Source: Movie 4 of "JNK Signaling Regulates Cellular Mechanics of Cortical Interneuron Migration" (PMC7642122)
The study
The authors culture explants of mouse E14.5 medial ganglionic eminence (MGE) on a layer of dissociated cortical cells, film interneurons migrating out, and test what JNK signalling does by drug inhibition or by genetic removal of Jnk.

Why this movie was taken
It is the drug-treated half of a pair on leading process branching; Movie 3 is the control. Cultures received 20 µM SP600125, a pan-JNK inhibitor. Interneurons carry Dlx5/6-Cre-IRES-EGFP and are green; the cortical cells beneath lack the transgene. Two clips play in succession, each covering about 1 h: clip 1 concerns the growth cone at the tip of the leading process (opening title card), clip 2 interstitial side branches, which arise along the leading process and not from the growth cone. Open arrowheads mark the event of interest. Confocal z-series for branching were taken with a 40x objective every 2 to 2.5 min. Clock in h:min:s; scale bar 15 µm.

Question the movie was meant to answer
How does the leading process behave under JNK inhibitor: do branches form at its tip or along its length, how often, and how long do they last?

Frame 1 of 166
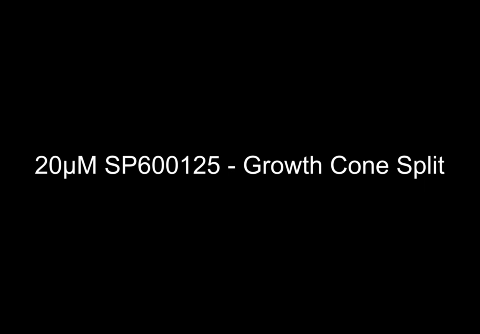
Cortical interneurons born in the MGE migrate by extending a leading process, tipped by a growth cone, ahead of the cell body. In other work on these cells, the growth cone splits to offer alternative directions, side branches sprout along the shaft, one branch is kept while the others retract, and the nucleus then jumps forward toward the swelling ahead of it. Branching is thus how the cell samples guidance cues and steers. Branches need actin to push the membrane out and microtubules to enter and stabilise them. JNK, a kinase whose known substrates include the microtubule regulators doublecortin, MAP1B and SCG10, is well placed to affect both their formation and their lifetime.

Here, interneurons expressing EGFP from the Dlx5/6 transgene crawl over unlabelled cortical cells, so their processes can be followed individually. SP600125 competes with ATP in all JNK isoforms, but it also hits other kinases, which is why genetic Jnk removal matters as a check.

No cell is visible yet: the title card announces only 20 µM SP600125 and a growth cone split. It tells us that tip splitting is still possible under the inhibitor, at least in the chosen cell; how often splits occur and how long they last can be judged only against the control.

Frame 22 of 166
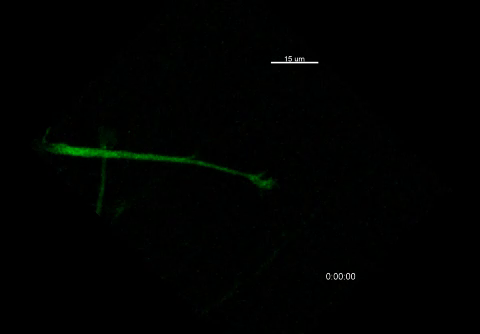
At the start of the clip, the inhibited interneuron has a long, polarised leading process with a single growth cone at its end, so 20 µM SP600125 has not abolished process extension or tip organisation in this cell. The visible process runs about 70 µm, is thicker toward its base and thins over the last third. No rounded cell body is clearly seen, so the soma probably lies at or beyond the thick end. The shaft's straightness suggests bundled microtubules holding it out under tension, though EGFP fills the cytoplasm and does not show them.

The growth cone is a small, compact swelling with short projections, probably actin-driven filopodia or lamellipodia; it has not yet divided into two branches. A tiny spur where the shaft narrows is too short to call a side branch. The fainter process crossing near the base probably belongs to another interneuron. This is the baseline for timing the split.

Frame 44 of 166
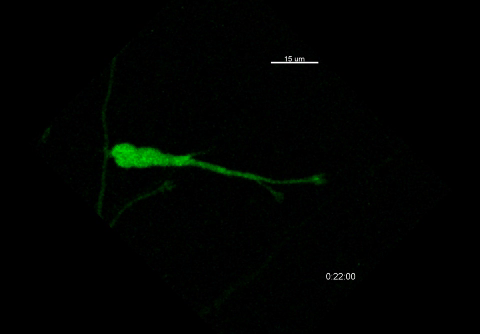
The growth cone divides under JNK inhibition, and the two daughters soon become unequal. It is already forked at 4 min and remains a compact fork at 10 min; by 14 min two distinct branches have separated. One keeps advancing and is about 20 µm long at 22 min, while the other stalls at roughly 9 µm with a small swollen tip and has drawn back slightly. Probably microtubules have stabilised the favoured branch, but EGFP cannot show this.

Meanwhile the cell body, which did lie at the thick end, comes into view and moves by nucleokinesis. A swelling forms ahead of it by 10 min, the soma jumps about 11 µm into it by 14 min, then it pauses as another swelling forms and is moving again by 22 min. A short trailing process disappears. The inhibitor therefore blocks neither tip splitting nor somal translocation here. The shaft spur persists, while a longer side protrusion at 14 min is gone by 22 min.

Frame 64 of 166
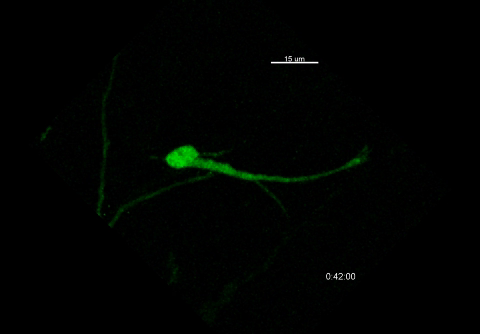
The inhibited interneuron keeps both daughters of its growth cone split while its soma completes another jump. The favoured branch grows from about 20 to 35 µm, and its growth cone splays briefly at 28 min, compacts, then spreads again at 42 min. The weaker branch had only paused: it lengthens from about 9 to 15 µm, but by 42 min it is thin and has lost its swollen tip, perhaps because it is starting to fail. The split has outlived 25 min, so inhibition does not make every branch short-lived.

The soma squeezes into the swelling and moves about 18 µm by 32 min, then rests, still short of the fork. A beaded trailing process is left behind and shrinks almost completely by 42 min, probably through actomyosin contraction at the rear. The fine spur persists and lengthens to about 10 µm; the soma has caught up with its base. A neighbour's process advances about 14 µm toward the shaft, so outgrowth continues there too.

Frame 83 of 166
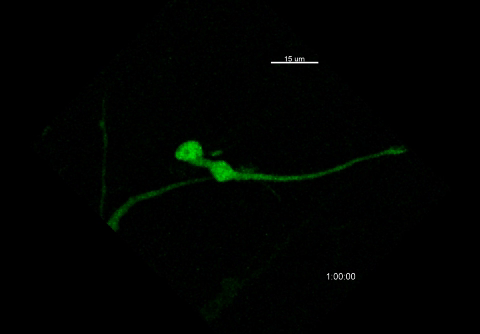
The inhibited interneuron is resolving its choice of direction: the favoured tip branch consolidates while the weaker one collapses late. The favoured branch advances another 13 µm or so; its growth cone spreads between 44 and 50 min, then narrows as it pushes forward. The weaker branch holds at about 14 µm until 50 min, then shortens to roughly 8 µm by 56 min and dims to a faint thread at 60 min, probably through loss of its microtubule and actin support. The split has thus left a trace for over 50 min, but only the control can show whether that is unusual.

The soma barely advances, yet a compact swelling rounds up about 12 µm ahead of it, joined by a neck. In uninhibited interneurons such a swelling receives the centrosome and Golgi before the nucleus jumps (PMC4396449). That cannot be assumed here: in this study's centrosome-labelled cells under SP600125, a swelling forms while the centrosome stays at the soma. The cell looks ready for nucleokinesis, with the nuclear jump still pending. The trailing process disappears. The fine spur shrinks to a short fragment, and a faint ruffle appears on the shaft just ahead of the swelling at 60 min.

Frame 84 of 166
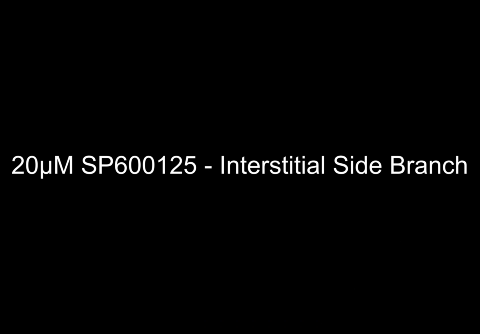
The movie now turns from the growth cone to the shaft: the title card announces an interstitial side branch under the same 20 µM SP600125. No cell is visible, so the first interneuron's pending nuclear jump goes unrecorded.

A side branch poses a different problem from a tip split. A growth cone already has dynamic actin and microtubule ends to divide between two daughters, whereas the shaft is held by bundled microtubules under a quiet cortex. In other neurons, a shaft branch starts as a local actin patch that pushes out a filopodium, and it lasts only if microtubules loosen, fragment or polymerise into it. JNK substrates such as doublecortin and MAP1B could influence that second step, so inhibition might plausibly leave sprouts that form but fail early.

The card implies that side branching still occurs in at least one treated cell; its lifetime must be timed in the clip and its frequency judged across many cells against controls.

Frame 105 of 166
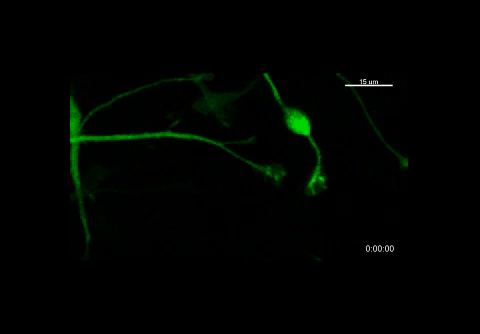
Several interneurons keep extended, polarised processes under JNK inhibition at the start of this clip, and one shaft already carries offshoots. That process, emerging from a crowded cluster at the field edge, runs about 65 µm and ends in a ruffled growth cone, probably rich in actin. An 11 µm branch leaves it roughly 19 µm behind the tip, and a fainter spur of about 5 µm stands on the thicker shaft further back. Because neither was seen forming, the longer one could be a true side branch or the losing arm of an earlier tip split, and any lifetime measured for them is a minimum.

A neighbour has an oval soma and a short, curved process, about 22 µm long and unbranched along its shaft, ending in a splayed growth cone; its opposite process leaves the field, so its direction of travel is uncertain. No arrowhead yet identifies the event, making this the baseline.

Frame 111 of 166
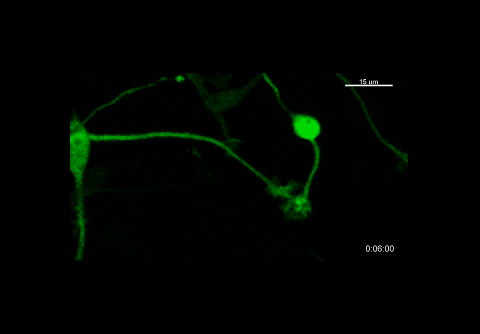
The inhibited interneuron withdraws both offshoots of its shaft, concentrating growth at the tip. The proximal spur is gone by 2 min. The 11 µm branch is about 8–10 µm long at 2–4 min and then shortens to a remnant of roughly 5 µm at 6 min, where a faint neighbour's process reaches the shaft and blurs the reading. Meanwhile the segment beyond that branch thickens and straightens, probably as cytoplasm and microtubules favour the surviving arm. Neither offshoot was seen forming, so this loss gives no full lifetime and cannot be pinned on JNK inhibition.

The growth cone fans out and advances about 5 µm, while the neighbour's moves about 9 µm; by 6 min they touch or overlap. The neighbour's soma shifts about 3 µm toward its short process, suggesting that this is its leading process. At the field edge, a soma glides into view, and a thin process beside it collapses to a bulb and retracts roughly 8 µm, so motility and pruning both continue under inhibitor.

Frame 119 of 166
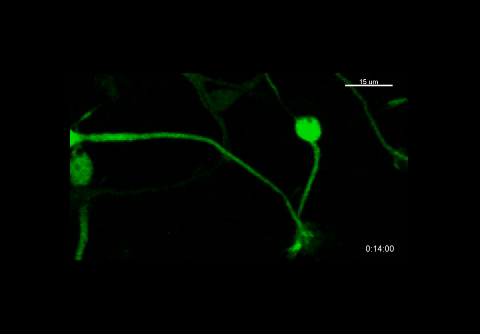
The inhibited interneuron keeps steering by its tip, adding no side branch of its own to the shaft. Its growth cone reaches the neighbour's and does not collapse or visibly retreat; the two move on as one overlapping ruffle. Over 8 min the neighbour's tip gains about 11 µm and the long process rather more, roughly 15 µm. Where the cones met, the long process acquires a sharp bend of about 20–25° toward the neighbour's heading. By 14 min the ruffle resolves into a fan on one side and a compact knob on the other, so the processes are beginning to cross. Contact could have caused the turn, but shared substrate cues could do the same, and true contact in depth is not shown.

The offshoots have not regrown; the faint material where the 11 µm branch stood now looks like another cell's process crossing the shaft. At the shaft's base a swelling appears by 10 min and spreads forward by 14 min, probably preparing nucleokinesis of a soma just outside the field. The other soma there glides about 8 µm, while the thin beaded process withdraws more than 20 µm. The neighbour's soma pauses as its rear process thins, supporting the direction inferred earlier. A faint 4 µm sliver beside its leading process is too indistinct to call a branch.

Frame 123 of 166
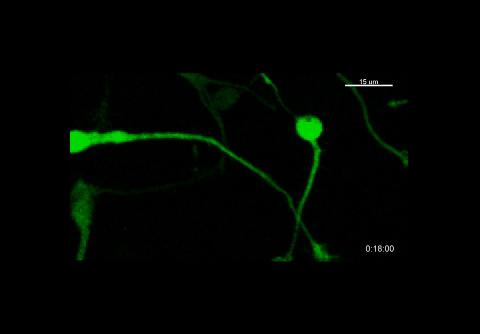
The inhibited interneurons separate at their tips while cell bodies advance. After meeting, the two leading processes cross and diverge: the long one continues 6–8 µm along the line it took after its bend, while the neighbour's thins toward its tip and reaches the field edge about 12 µm away. The bend in the long process remains as a kink in its shaft just before the crossing. The encounter therefore neither collapsed nor tethered the tips, though it may have turned one of them.

The long process's soma edges into view as the diffuse swelling ahead compacts by 16 min and enlarges, the usual prelude to nucleokinesis. The dimmer soma moves about 11 µm, mostly after 16 min, elongating as it enters the dilation ahead, probably pulled and squeezed by microtubule motors and actomyosin. It now sits at the base of a faint, roughly 40 µm process, which may be its own branch.

A 1–2 µm spur appears near the base of the neighbour's leading process, possibly a filopodium that could seed a side branch; its earlier sliver is gone. Faint fragments beneath the long shaft have no clear attachment.

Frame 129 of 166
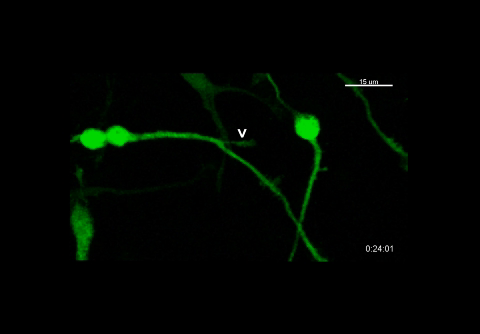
The inhibited interneuron makes a new side branch on its shaft, roughly 45–50 µm behind the tip, so SP600125 does not prevent interstitial branching in this cell. The shaft is smooth there at 20 min; a sprout of about 6 µm, marked by the arrowhead, stands at 22 min and reaches about 10 µm at 24 min. Such speed fits actin-driven protrusion, with microtubule entry untested. It arises near where the earlier 11 µm offshoot stood, perhaps a reused weak spot. A dim process crosses there and blurs the base, but the sprout is two to three times brighter than that process when it first appears, which favours the bright shaft as its parent. Further along, small spurs become a ruffle by 24 min, and the neighbour extends a roughly 3 µm filopodium.

Meanwhile the soma advances about 5 µm by 20 min, then stops behind a rounded swelling joined by a narrow neck. The sprout thus appears as the nucleus awaits its jump. The dimmer soma glides about 8 µm, leaving the faint 40 µm process behind it, so if that process is its own, it is not leading.

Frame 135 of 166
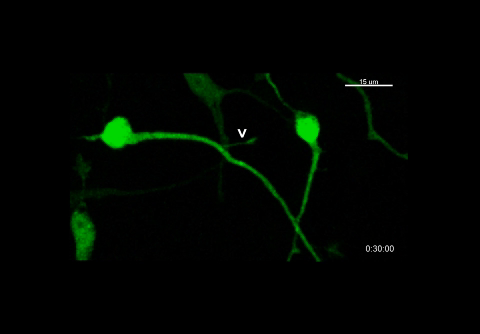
The inhibited interneuron makes its pending nuclear jump while keeping the new side branch, so here somal movement and branch survival proceed together under SP600125. Between 24 and 26 min the soma crosses the narrow neck and fills the swelling, moving about 8 µm, then stays put to 30 min. Probably microtubule motors pull the nucleus while rear actomyosin pushes it; the trailing bulb thins and beads as the rear contracts.

The branch peaks near 13–14 µm at 26 min as a thin thread, then draws back to about 10 µm as its tip splays at 28 min and compacts to a small knob. It has lasted at least 8 min, probably still testing its surroundings, and the soma remains about 34 µm short of its base. The shaft bows near the branch, perhaps slackened by the soma's advance.

The shaft's distal ruffle vanishes by 26 min and the neighbour's filopodium fades, whereas a new small spur persists near the neighbour's tip. Most protrusions therefore fail early, but without the control this cannot be blamed on JNK loss.

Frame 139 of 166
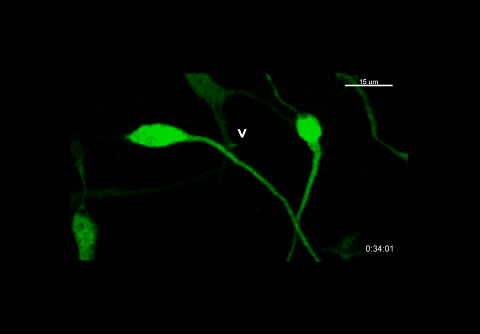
The inhibited interneuron makes another nuclear jump as its side branch fails, so SP600125 stops neither step here. The soma stays round until 32 min, with only a small bulge ahead of it. By 34 min it has moved about 12 µm and stretched into a spindle nearly 19 µm long, while the trailing process shrinks to almost nothing. This fits a nucleus pulled by microtubule motors and squeezed by rear actomyosin. The shaft's bow flattens, perhaps as tension returns.

The branch is still about 10 µm long at 32 min, although its tip knob has dimmed, and is a 4–5 µm stub at 34 min, giving a life of roughly 12 min so far. It probably never gained stable microtubules. The soma's centre is still about 22 µm short of its base, so the nucleus did not simply overrun it. The stub touches the dim cell's crossing process but is brighter than it, so it more probably belongs to the bright shaft.

The neighbour's soma stays put and its distal spur disappears. Beside the long shaft, a fainter growth cone fans out and splits into two lobes by 34 min. Its owner is unclear, but a second tip is dividing under the inhibitor.

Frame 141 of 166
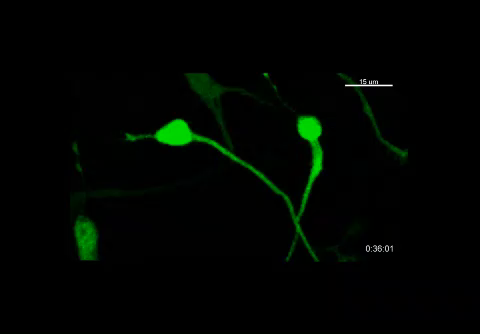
The inhibited interneuron finishes its jump by drawing its rear forward, and the side branch is now gone. The soma shortens from about 19 to 12 µm: its front gains barely 2–3 µm while its rear advances about 9 µm, leaving a trailing process whose splayed end remains near the old rear. This suggests that actomyosin squeezed the nucleus and cytoplasm forward while the tail stayed stuck to the substrate.

No stub remains at 36 min, so the branch lived 12–14 min, given the 2 min sampling. The shaft is smooth there, and the dim cell's process now ends against it instead of continuing beyond.

The neighbour probably prepares its own nucleokinesis under SP600125: its soma rounds up, a broad shaft widening forms about 10–11 µm ahead, still joined by a neck nearly as thick, and its rear process breaks into faint beads. The two lobes of the fainter growth cone draw apart into separate arms, so that split has become a true fork. The dimmer soma at the field edge has stalled, and its thin process is beading too.

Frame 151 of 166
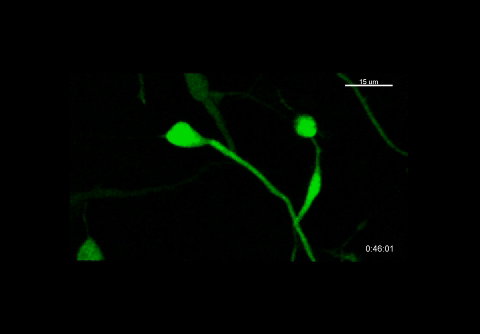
Nucleokinesis is out of step with its swelling in the inhibited neighbour: the swelling travels ahead without the nucleus. Between 36 and 46 min it goes from about 11 to 18–19 µm in front of the soma, and the thick neck between them thins from about 3 µm to a thread of 1 µm or less. The soma stays round and slips back slightly, about 1.5 µm. Cytoplasm has moved forward while the pull or rear squeeze on the nucleus has not engaged; whether the centrosome went with it is unknown. A jump may simply be late; a control must decide whether JNK inhibition matters.

The fainter forked growth cone shows a full branch cycle. One arm extends to nearly 19 µm at 42 min, then its tip compacts to a bulb at 44 min and draws back by 46 min, while the other arm stays short and ruffled near the fork.

The long-process cell rests, its soma shifting only about 2–3 µm as it gathers in its roughly 9 µm trailing process. A diffuse widening ahead at 42–44 min merges into a tapering soma rather than a rounded swelling. No side branch re-forms on its visible shaft. The dimmer soma resumes gliding after 38 min, moving about 7 µm further from the faint process, which therefore probably is not its leading process.

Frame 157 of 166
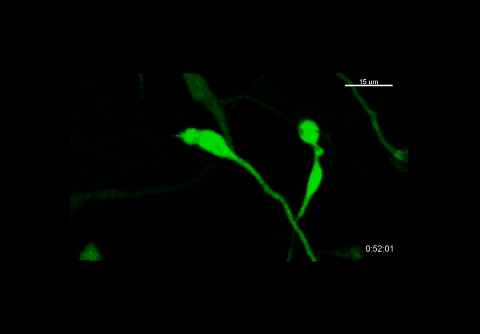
The inhibited long-process interneuron makes another nuclear jump, again by wait and release: its soma stays nearly still from 46 to 50 min while a small swelling forms about 13 µm ahead, then moves some 9 µm by 52 min. It elongates as it fills that region, and a constricted bulb is left at the rear, probably cytoplasm being squeezed forward by actomyosin. The shaft kinks sharply just before the jump and partly straightens after it, perhaps because tension along the process fell and then recovered. No side branch forms on the visible shaft.

The neighbour's uncoupling begins to reverse from both ends. Its swelling slides back about 2 µm while its soma creeps forward about 2 µm, closing the gap to roughly 15 µm, and a small bulge appears in the neck at 52 min. This suggests that tension is drawing the two together and favours a delayed jump over a failed one, though the nucleus has not yet crossed.

The retracting arm of the fainter fork is gone by 50–52 min, so that arm lasted about 16 min. Elsewhere, a ruffled, growth-cone-like fan spreads at the field edge, so protrusion continues under SP600125.

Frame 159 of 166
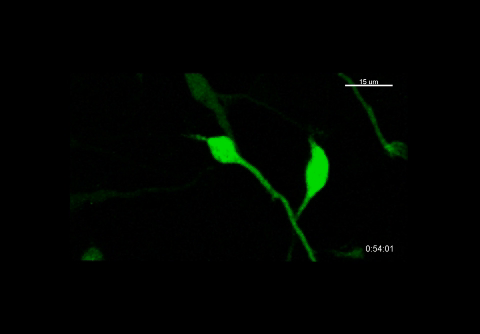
The inhibited neighbour completes its delayed nuclear jump, so the long uncoupling of nucleus from swelling was a wait and not a failure. Within 2 min its soma moves about 12 µm, passes the narrow neck and fills the swelling, stretching from a roughly 8 µm sphere into a spindle about 16 µm long with only a short tail behind. After more than 15 min of near standstill, such speed suggests sudden release, probably as microtubule motors and rear actomyosin finally engage the nucleus. SP600125 therefore does not block nucleokinesis here, though only the control can show whether the delay is unusual.

The long-process interneuron finishes its own jump: its rear bulb is drawn in, the soma shortens from about 16 to 10 µm, and a thin, beaded trailing process of about 8 µm remains, probably still attached to the substrate. A spur of 1–2 µm appears at the shaft's bend, roughly 15 µm ahead of this soma; it is probably a filopodium, still too short to count as a side branch.

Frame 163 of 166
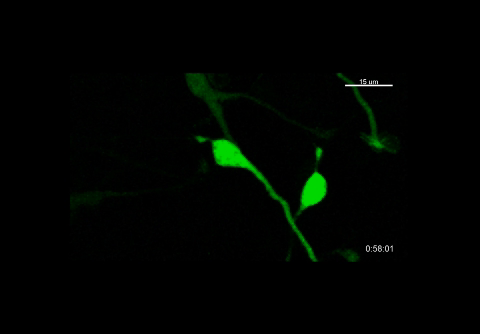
The inhibited neighbour finishes its nuclear jump by pulling in its rear, the same order the long-process cell followed earlier. Between 54 and 58 min its soma shortens from about 17 to 11 µm as the rear advances roughly 9 µm and the front only about 3 µm. A thin thread ending in a small bulb stays behind, which fits actomyosin squeezing cytoplasm forward while the tail is still stuck to the substrate.

The long-process interneuron creeps about 2 µm, tapers into a widened shaft base and draws its tail into a knob, perhaps preparing its next step. The spur at its bend flattens away, so it was a failed protrusion that never became a side branch.

A dim cell at the field edge has two arms that appear to fork close to its soma; the thinner one, about 35 µm, thickens and its tip spreads. It could be a lasting branch, or another cell crossing. Another growth cone splays to both sides without yet splitting.

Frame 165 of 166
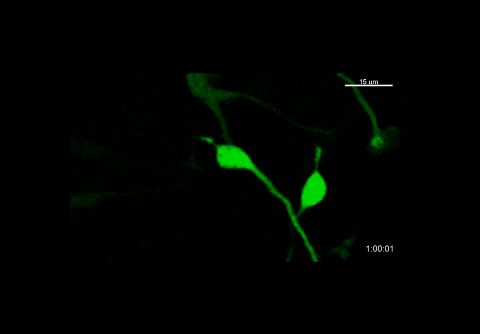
Both inhibited interneurons end the clip resting between nuclear jumps, with no side branch on either visible shaft. The long-process cell's soma creeps only 1–2 µm and still tapers into its shaft base, while its tail stays drawn out behind, probably held by adhesion. The neighbour's soma does not move, and no new swelling rounds up ahead of either nucleus.

The growth cone that had splayed to both sides pulls in one side and keeps a faint lobe on the other, so its spreading did not become a split. This looks like actin-driven exploration that failed to consolidate. Another fan at the field edge now extends short, divergent arms, too brief to call branches. The dim cell's thin arm persists, but its tip narrows.

Under SP600125, then, tip splits and shaft sprouts both form here. One split left a trace for over 50 min, a second, of a fainter growth cone, lost an arm after about 16 min, and the marked side branch lasted 12–14 min. Whether JNK inhibition changed their frequency or lifetime needs the control and many more cells.

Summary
Interneurons migrate in two coupled steps: the leading process explores and branches, then the nucleus jumps toward a swelling ahead. Both steps continued under 20 µM SP600125.

In clip 1 the growth cone had forked by 4 min and its daughters separated by 14 min. One grew beyond 35 µm; the other paused, regrew to about 15 µm, then faded to a remnant of about 8 µm by 56–60 min. The soma jumped by 14 and 32 min, and another swelling was ready at the end.

In clip 2 two existing offshoots were lost, one by 2 min and one by 8 min. A new side branch appeared at 22 min, peaked near 13 µm at 26 min and was gone at 36 min. A fainter growth cone split at 34 min; one arm reached nearly 19 µm, then retracted by about 50 min. The long-process soma jumped at 24–26, 32–34 and 50–52 min; a neighbour's jumped at 52–54 min after a long wait. Actomyosin and microtubules probably drive these steps, but cytoplasmic EGFP shows neither.

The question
The movie answers it partly. Under inhibitor, branches form at both sites. The tip split (frames 22–83) left a trace for over 50 min. The marked side branch (about frames 127–141) lasted 12–14 min; a dim process crosses its base, but its brightness favours the long shaft as its parent. A second tip split (frames 139–155) lost an arm after about 16 min.

Set beside the control cells of Movie 3, the side branch is shorter and briefer: the control one lived about 30 min and reached nearly 20 µm. The tip branch is not: the arms of the control's first split were gone by about 46 min, and that growth cone split again at about 24 min. These are one chosen cell per clip, and the long process's tip leaves the field, so frequency and average lifetime need many cells. The Jnk-deleted cell of Movie 7 also carried a side branch, for about 20 min, captioned as short-lived, which argues against a purely off-target effect.

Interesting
1. Swelling and nucleus uncouple. The neighbour's swelling moved from about 11 to 18–19 µm ahead (36–46 min) while its soma stalled; the swelling then slipped back as the soma crept forward, and the soma jumped about 12 µm in 2 min. A treated cell in Movie 5 also waits over 30 min behind a swelling. In Movie 9 the centrosome enters the swelling in control, but in two treated cells it stays at the soma and then passes into the trailing process, so swellings here may lack it. The captions give slower nucleokinesis with drug but a higher rate after Jnk deletion, so the delay cannot simply be assigned to JNK. The event is clear, the cause uncertain. Track centrosome and swelling together in drug-treated and Jnk-deficient cells.

2. Leading processes meet and cross without collapse (6–18 min), but the long one turns about 20–25° where they met and keeps that bend. Contact may steer without repelling, or both may follow substrate cues. Confident in the crossing and the bend, low in true contact. Inspect the z-series with membrane labels, and score encounters with and without inhibitor.

3. Somal jumps are often front first, rear later: the soma stretches, then its rear gains about 9 µm while its front moves only 2–4 µm (34–36 and 54–58 min). This suggests separate pull and squeeze steps. Fairly confident of the sequence in two cells, less of the mechanism. Image myosin II and microtubules, and apply blebbistatin acutely between the steps.

